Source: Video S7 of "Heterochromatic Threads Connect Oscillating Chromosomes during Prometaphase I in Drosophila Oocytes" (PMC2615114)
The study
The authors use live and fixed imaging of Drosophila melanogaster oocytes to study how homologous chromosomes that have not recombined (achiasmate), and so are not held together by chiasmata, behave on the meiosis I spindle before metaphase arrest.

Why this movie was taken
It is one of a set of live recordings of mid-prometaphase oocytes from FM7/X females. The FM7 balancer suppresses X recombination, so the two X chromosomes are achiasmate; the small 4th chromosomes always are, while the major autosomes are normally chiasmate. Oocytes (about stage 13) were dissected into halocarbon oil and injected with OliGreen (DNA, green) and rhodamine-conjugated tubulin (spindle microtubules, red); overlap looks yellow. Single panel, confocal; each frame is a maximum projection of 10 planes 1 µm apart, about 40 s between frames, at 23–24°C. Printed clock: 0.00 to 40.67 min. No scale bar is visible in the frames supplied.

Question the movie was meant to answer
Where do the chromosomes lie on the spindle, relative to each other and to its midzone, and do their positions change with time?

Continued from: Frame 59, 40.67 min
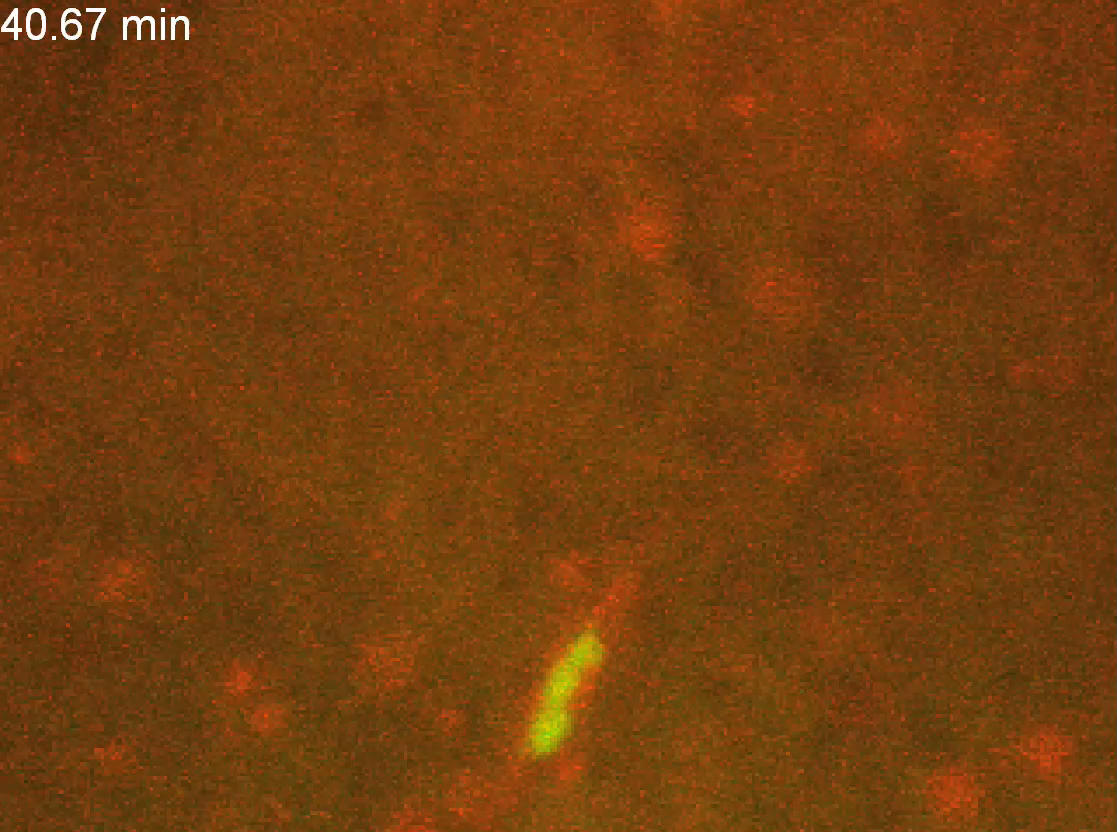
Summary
The Drosophila oocyte keeps its chromosomes moving along an already bipolar, acentrosomal prometaphase I spindle. Other work indicates that chiasmata let bivalents balance under tension, whereas achiasmate partners rely on heterochromatin threads [PMC2631148] and on Nod, which pushes chromosomes away from the poles. Shifting kinetochore-microtubule forces and such links probably explain what follows, though the movie measures no forces. Nod is probably not strictly needed for the returns, because outlying chromosomes also rejoin and cross in a nod-mutant oocyte filmed for the same study.

At 0.00 min two similar small bodies, probably the Xs, flank one large DNA mass. One pulls clear within two minutes, but both return by about 9 min, and the chromosomes compact by 14.0 min. They then split into two sizeable bodies by 16.8 min. By 18.9 min a middle body has shifted from one neighbour to the other, leaving a lone body in the opposite half-spindle. This slower, spread phase lasts until the lone body returns at about 30 min. A joined chain forms by 31.6 min and persists to 40.67 min. A tiny speck, probably a 4th, is seen in one half-spindle through much of the movie from 6.3 min. The spindle remains bipolar without sustained lengthening, so nothing indicates anaphase.

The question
The movie partly answers it. It clearly shows that positions change: chromosomes occupy both half-spindles at 0.00 min, gather by 14.0 min, spread as three bodies at 22.43 min, and rejoin as a chain by 31.6 min. They therefore leave the main group and return, rather than holding fixed places or separating irreversibly. In the X/X oocyte filmed for the same study, by contrast, the chromosomes stay in one central mass once the spindle forms. At the end of this movie they lie along the central spindle as an elongated chain, not a compact metaphase mass.

OliGreen marks all DNA, so identities are only inferred from amount. Each early outlier has about the share expected of one X, while the later lone body has nearly twice that, as if both Xs shared a half-spindle. The probable 4th lies on one side; its partner is never resolved. Faint poles and an unmarked midzone make exact positions approximate.

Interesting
1. The chromosome axis turns by about 25° by 33.66 min and 30° by 40.67 min as the spindle drifts. Cytoplasmic granules drift with the spindle but appear to turn by less than 10°, which favours the spindle pivoting within the cytoplasm. I am confident of the turn in projection, less so of the cause, because granule rotation is noisy. Tracking granules and a cortical marker in three dimensions would separate these.

2. A tubulin-rich patch stays beside one half-spindle and can be followed from about 8 min to the end. It could be a small microtubule array near the spindle, or a granule carried along with it. I am fairly confident that it is one structure, but not what it is. An EB1 reporter would test for growing microtubules; brief cooling would test for disassembly.

3. Chromosome movement slows while OliGreen signal fades, ending in a chain that holds together. This could be approach to metaphase, or light or dye damage; I am moderately sure of the slowing, not its cause. Sparse imaging with a histone reporter, followed by fixation and X- and 4th-specific FISH, would test this and the identities proposed here.

